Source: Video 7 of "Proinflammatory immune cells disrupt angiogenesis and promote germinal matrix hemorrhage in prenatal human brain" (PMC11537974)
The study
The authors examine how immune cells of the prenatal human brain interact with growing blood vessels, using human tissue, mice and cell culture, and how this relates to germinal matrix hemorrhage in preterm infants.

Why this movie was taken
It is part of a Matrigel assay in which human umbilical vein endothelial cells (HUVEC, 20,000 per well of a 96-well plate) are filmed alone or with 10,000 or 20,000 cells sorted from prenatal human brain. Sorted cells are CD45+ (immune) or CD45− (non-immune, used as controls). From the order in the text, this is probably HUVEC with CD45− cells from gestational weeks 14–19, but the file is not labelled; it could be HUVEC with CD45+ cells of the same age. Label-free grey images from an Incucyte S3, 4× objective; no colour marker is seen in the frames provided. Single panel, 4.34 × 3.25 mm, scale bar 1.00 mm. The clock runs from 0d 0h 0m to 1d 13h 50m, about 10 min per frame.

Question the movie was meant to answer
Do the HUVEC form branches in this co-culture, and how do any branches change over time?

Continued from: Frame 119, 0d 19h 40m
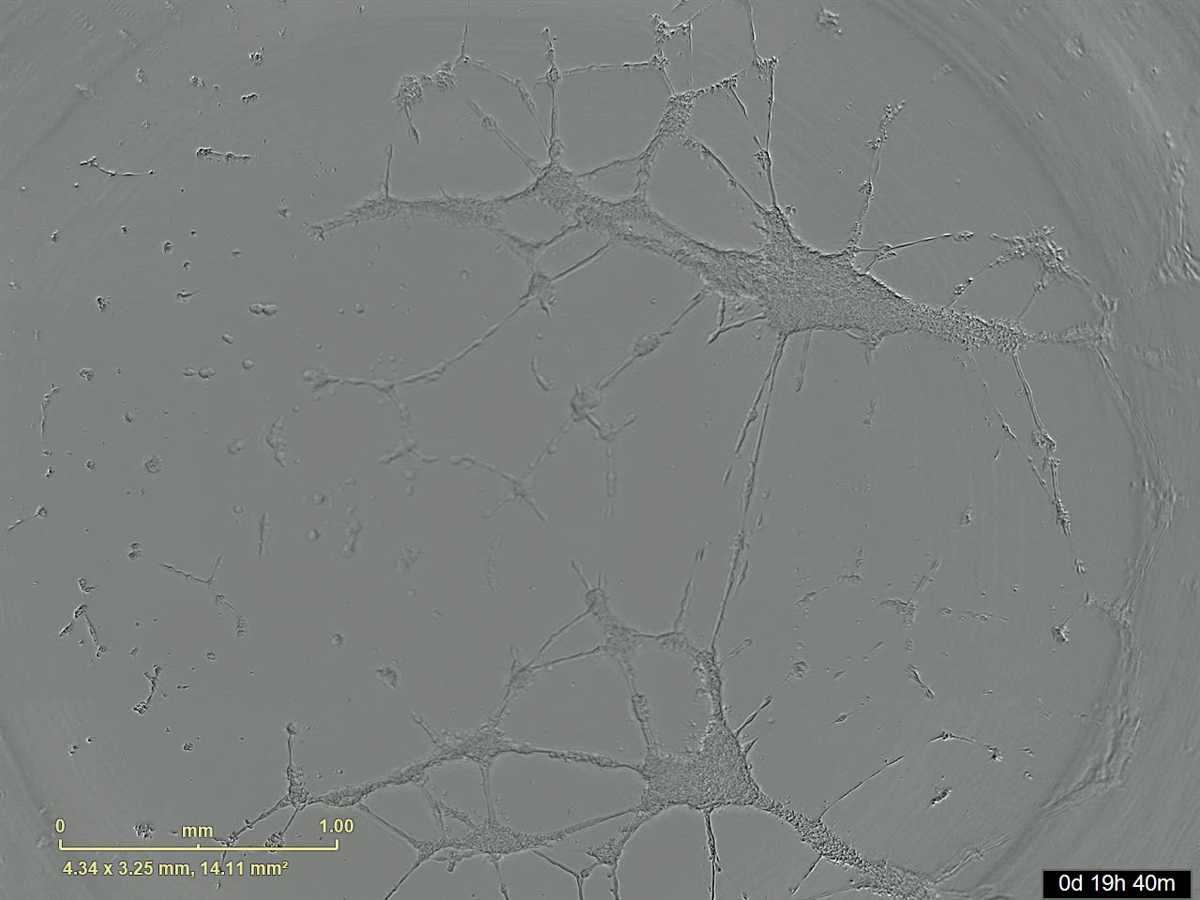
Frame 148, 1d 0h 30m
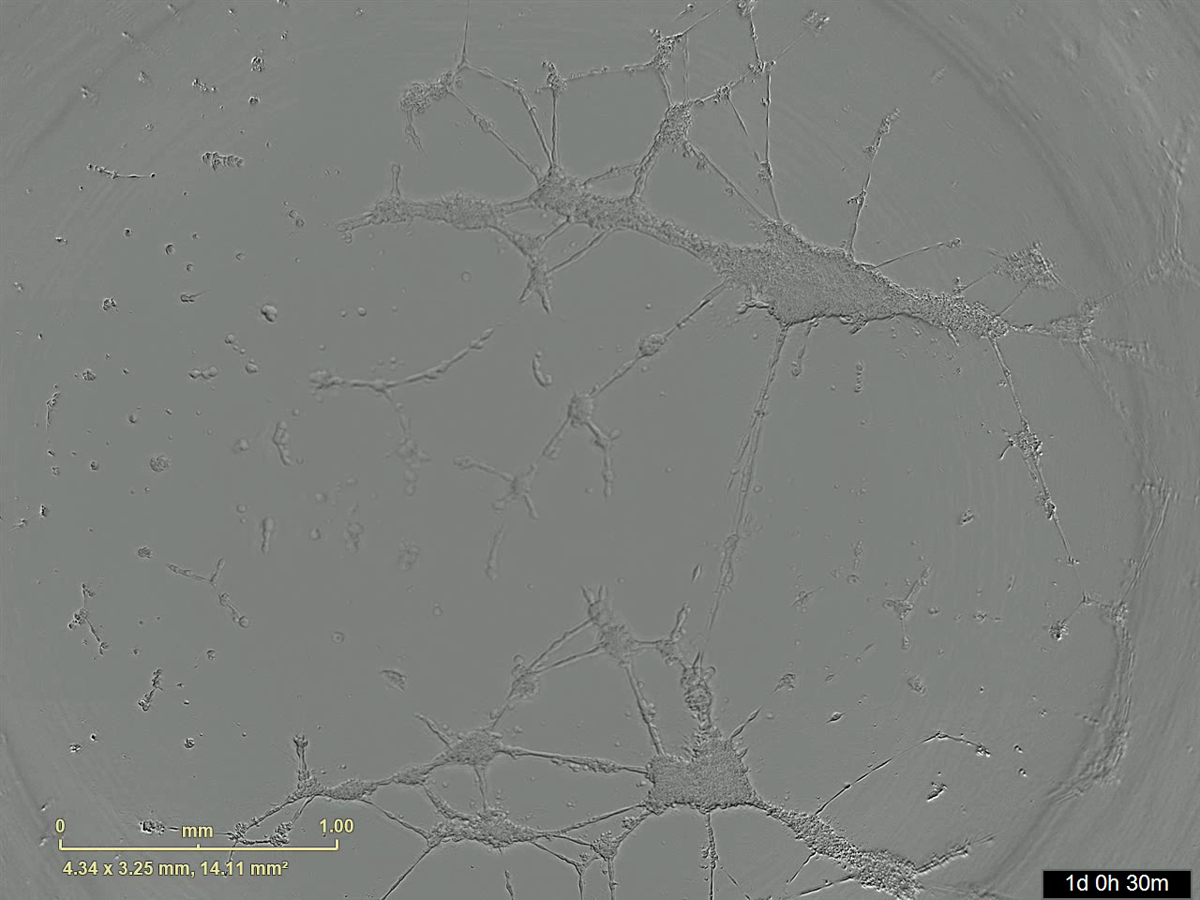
The endothelial network is now gathering its cells into nodes and trunks, and the cords between them are thinning or breaking. HUVEC in the upper dense patch draw back its left tip by roughly 0.1 mm, squeeze the oval pore there and pull in the underside spurs. At the other end, the cell cluster compacts but keeps a thin link to the well-edge node, which shifts inward as if it is being pulled or has slipped its anchor. Lower nodes thicken too, suggesting contraction and migration along cords rather than proliferation.

Pruning continues. The weaker of the two converging strands below the patch loses its attachment between about 22h 20m and 23h 30m, and its cells are drawn into the clump on its partner. The side chain's thread to its node fades to the limit of visibility after about 23h 10m, and the central cluster separates from its lower branch. The central strand still falls short of the lower network, supporting the earlier reading of a break. The main bridge still spans the gap, but its lowest part narrows to a fine link from about 23 h.

In the upper mesh, two broken strands appear joined again, so some HUVEC can probably still extend and make contacts. At about 24 h the frame persists with fewer branches.

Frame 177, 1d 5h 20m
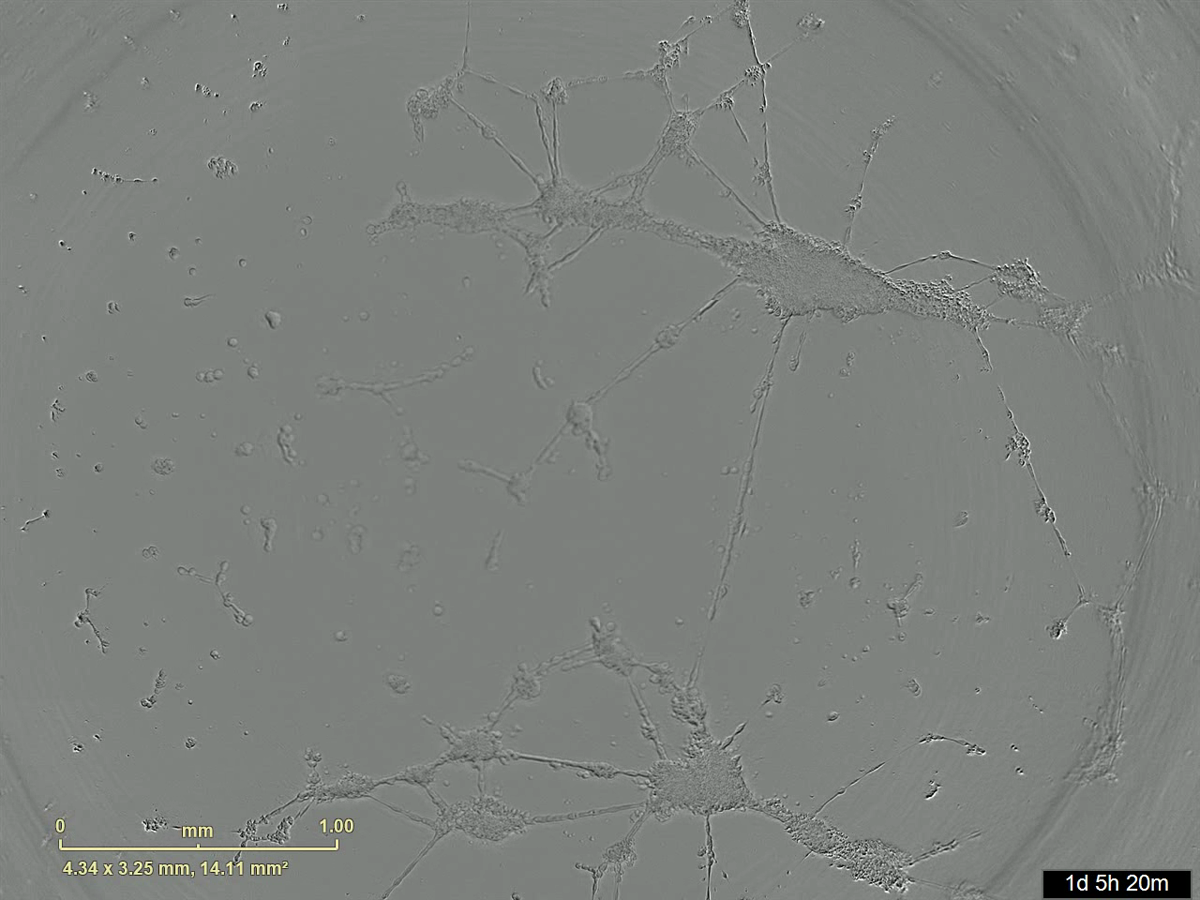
The endothelial network keeps shortening and tightening on a frame that still holds, with local losses partly offset by a new contact. HUVEC draw the left tip of the upper patch in by about another 0.1 mm, and isolated chains and stubs in the centre also shorten and bead. The main bridge's paired strands come together into one taut cord, probably by zippering of cell contacts under shared tension. Its lower end changes most: by about 1d 2h the cells of the upper segment stop at a blunt tip, and only a barely resolved thread continues to the stub on the lower network. Cells have probably drawn out of this stretch, leaving thin processes or matrix strands to carry the load.

In the lower network a small mesh narrows, and a link between two bottom nodes is lost. In the upper mesh, the beaded cord along the outer side parts in its middle by about 1d 4h. At the patch's tapering end, a side strand that had ended freely meets a process from the compacting cell cluster by about 1d 3h and closes a loop. The chain below thins near the patch to a beaded thread that is sometimes unresolved, suggesting failing adhesion. Some cells can therefore still reconnect, perhaps because contraction brings neighbours within reach, but this is repair rather than renewed branching.

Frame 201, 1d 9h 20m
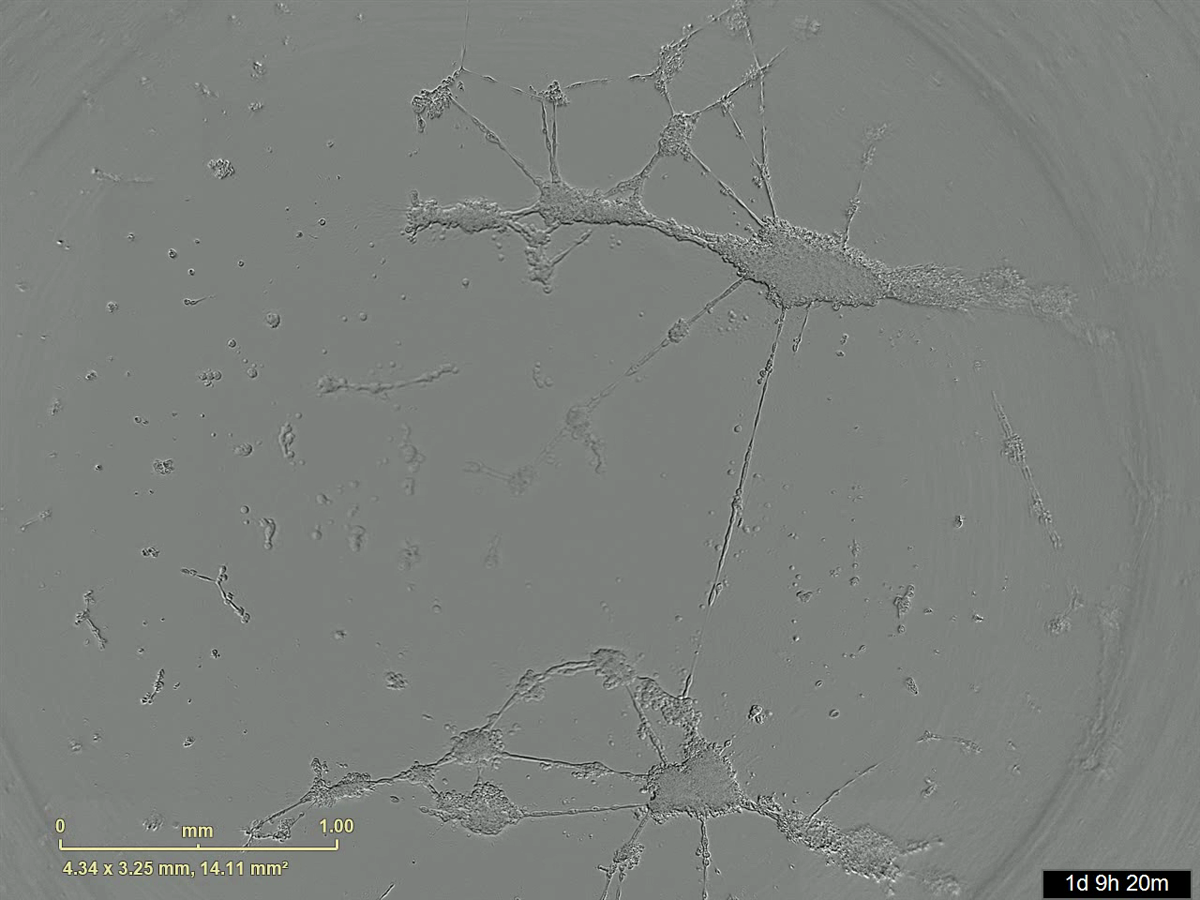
The endothelial network keeps contracting while more of its weak links give way, without collapsing. The chain below the upper patch, already thinned to a beaded thread, still spans to the patch at 1d 8h 50m and is broken by 1d 9h. Its free end then draws back toward its own cell clump, leaving a few fragments along the old path. It also no longer visibly reaches its lower node, so the cells are left as an isolated segment. This supports tension snapping a link already weakened, although death of its cells cannot be excluded.

In the lower network, one node sheds its leftward and downward strands and rounds up, opening adjacent meshes but keeping its link to the large hub. Beside it, HUVEC in the arch draw in a spur and zip paired cords together. The upper patch's left tip shortens steadily by another 0.12 mm as its pores nearly close. In the sharpest view, fine striations fan out in the gel ahead of that tip, probably matrix pulled into ribbons, as reported around endothelial cells on Matrigel (PMC4133044). The main bridge holds, but by a fine thread across its lowest part.

The loop at the tapering end persists at 1d 8h 40m; its later disappearance coincides with local defocus, so it is not evidence of pruning. No new branching offsets the losses.

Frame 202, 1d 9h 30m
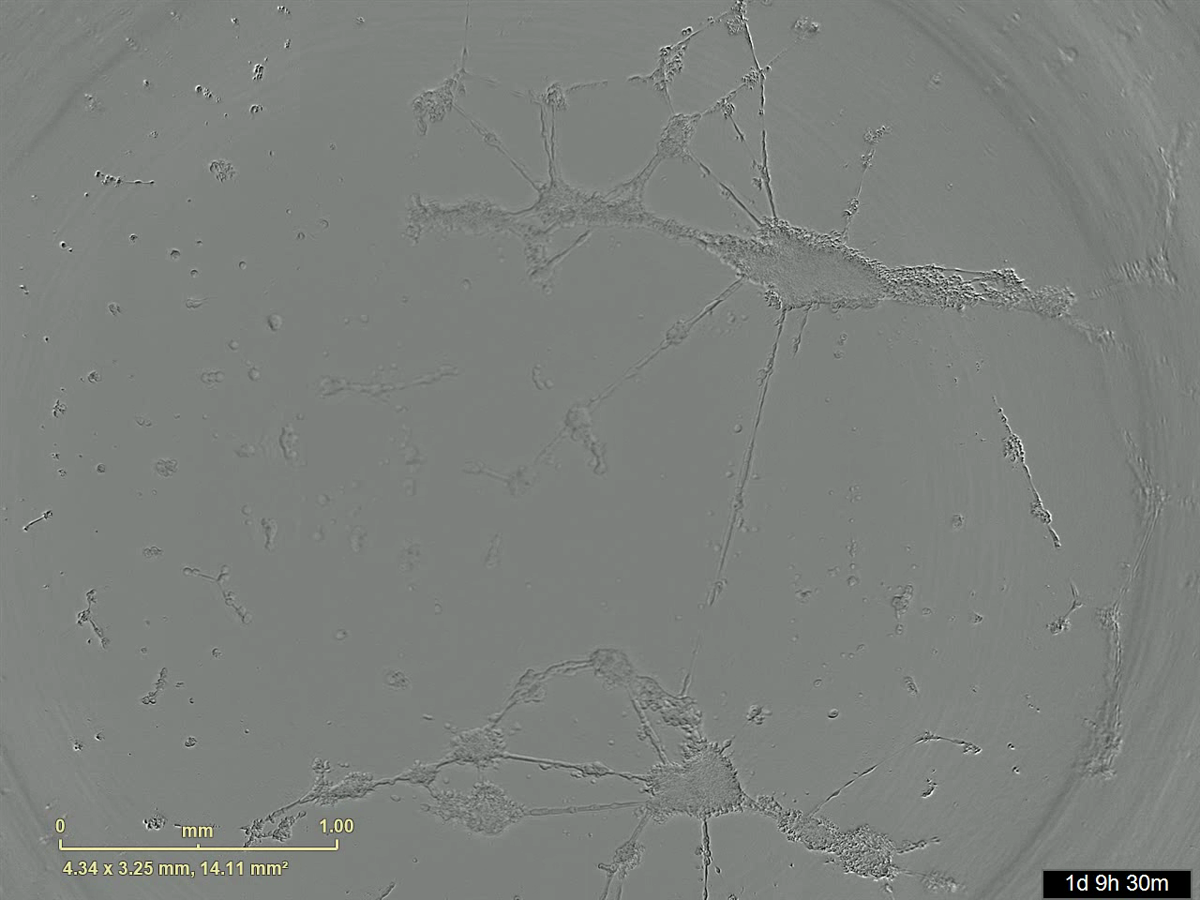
The endothelial network has not measurably remodelled in these 10 minutes: its hubs, cords and gaps keep their positions, and the main bridge still spans between the upper and lower networks. The apparent changes come from focus shifting toward the well margin, where the gel surface probably curves to a different height, so cells sharpening there are not new growth and softer central cords are not dissolving.

The sharper margin does settle two points. At the upper patch's tapering end, a thin, taut strand still runs to the compact cell cluster and encloses a narrow slit, so HUVEC have kept the loop, as suspected. The isolated chain below is confirmed as detached at both ends, yet its cell clumps remain joined by a fine, straight cord. Those cells therefore probably still have some matrix anchorage and mutual adhesion, rather than having simply disintegrated. Cells along the well edge also become visible, but their connection to the patch remains unclear.

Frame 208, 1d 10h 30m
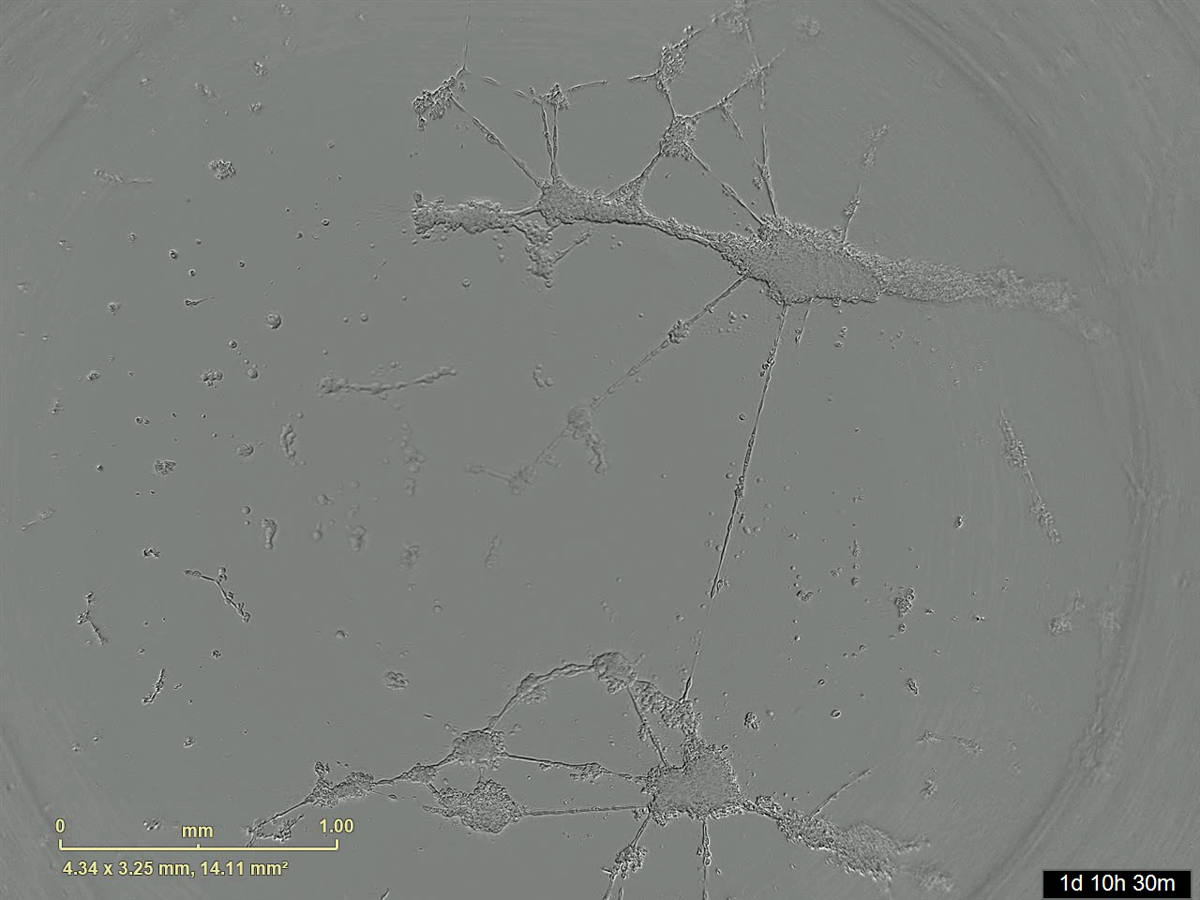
The endothelial network is nearly at rest over this hour. The upper patch's left tip, the lower hubs and the arch all hold position, so HUVEC contraction is now too slow to measure clearly on this timescale, perhaps because tension and matrix resistance are close to balance. The focus swings back from the well margin to the centre, mostly in the last 10 minutes, so softening of the tapering end and the isolated chain beside it is not cell loss.

The sharper centre shows how the main bridge still spans. Its thick upper segment stops at a blunt tip, as it did earlier in the hour, but a fine, straight thread runs on from it for roughly 0.3 mm to the stub on the lower network. The apparent gap in softer frames is therefore unresolved thread rather than a break. Such a thread is probably a drawn-out cell process, a matrix strand or both, and its straightness suggests it carries tension. In the upper mesh, HUVEC keep several fine, taut links between nodes, but I see no new branches.

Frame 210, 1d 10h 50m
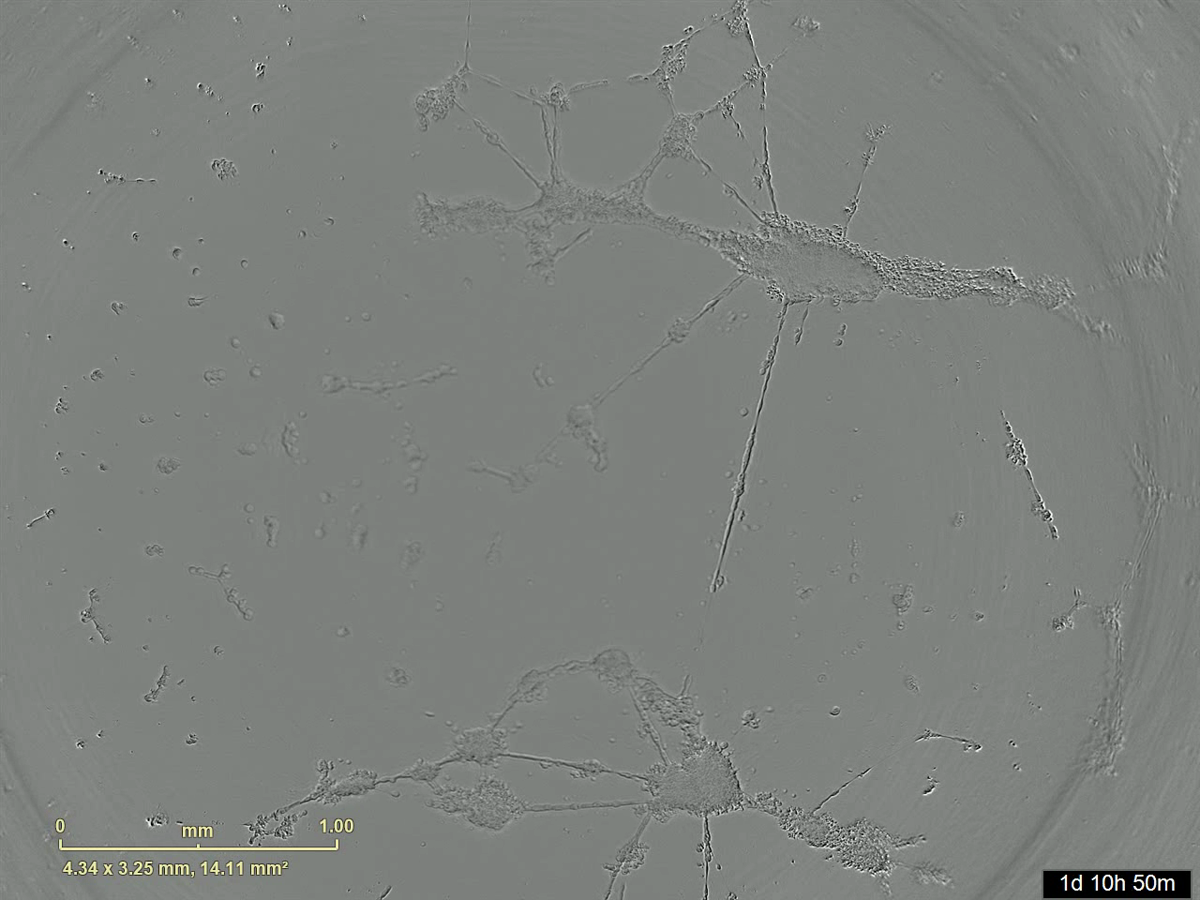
The endothelial network does not measurably remodel over these 20 minutes. The hubs, arch and upper patch hold their positions while focus moves back toward the well margin, so HUVEC sharpening there are not new growth and the softer left half of the patch is not dissolving. Contraction therefore still seems close to balanced by the matrix.

The main bridge remains under load on its thread. Its upper segment ends in the same small blunt tip, and the fine thread can still be followed beyond it across much of the way to the lower stub, which is now softer. The tip has not retracted, which fits an intact, tensed connection; matrix adhesions along the segment probably share the load.

At the patch's tapering end, HUVEC still enclose the narrow slit, and the isolated chain keeps its fine cord between clumps. A short tail points toward the well-edge cells, but no clear connection or new branch is seen.

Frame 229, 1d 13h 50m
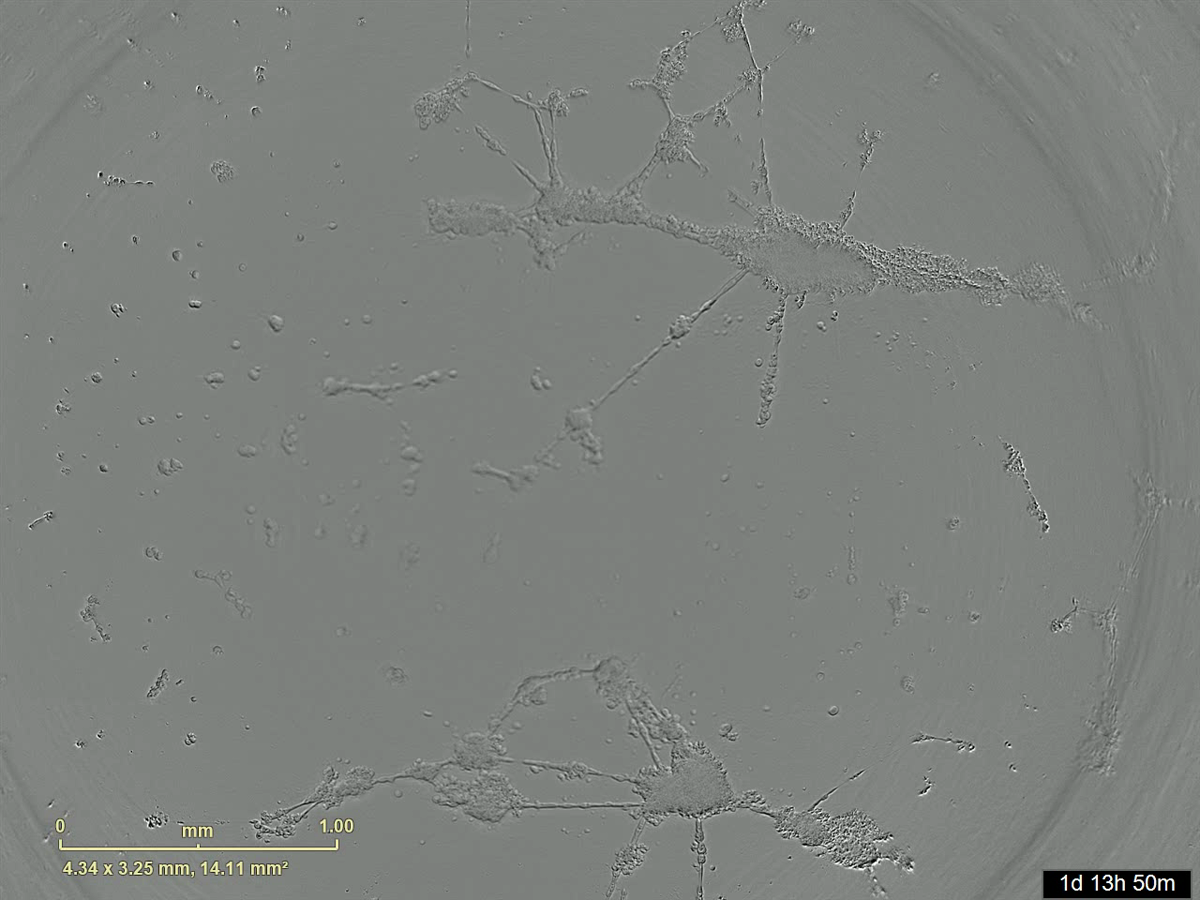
The balance I described was temporary: the endothelial network's remaining taut links now fail in quick succession. In the upper mesh, the long right strand and the strand beside it both part by 1d 11h, within one 10-minute step, leaving opposing stubs, and a left strand has pulled away from its node by 1d 11h 50m. Links breaking together fits one failure shifting load onto its neighbour, though this is a guess.

The main bridge goes next. Its tip stays put through 1d 12h 10m, then springs back about 0.4 mm toward the upper patch by 1d 12h 20m, while the lower stub goes slack. It creeps about 0.2 mm further by the end, until just under half the length of the segment remains as a thicker, beaded stub. This fast-then-slow shortening fits snapping of the fine thread, or of its anchorage, followed by slower contraction. Cell death may have weakened it. The cluster at the tapering end draws in about 0.1 mm, and the isolated chain shortens.

The lower arch, hub and central diagonal cord persist. Branches therefore formed within hours and were mostly pruned by 38 h, without lasting renewal; partner-cell effects need the comparison wells.

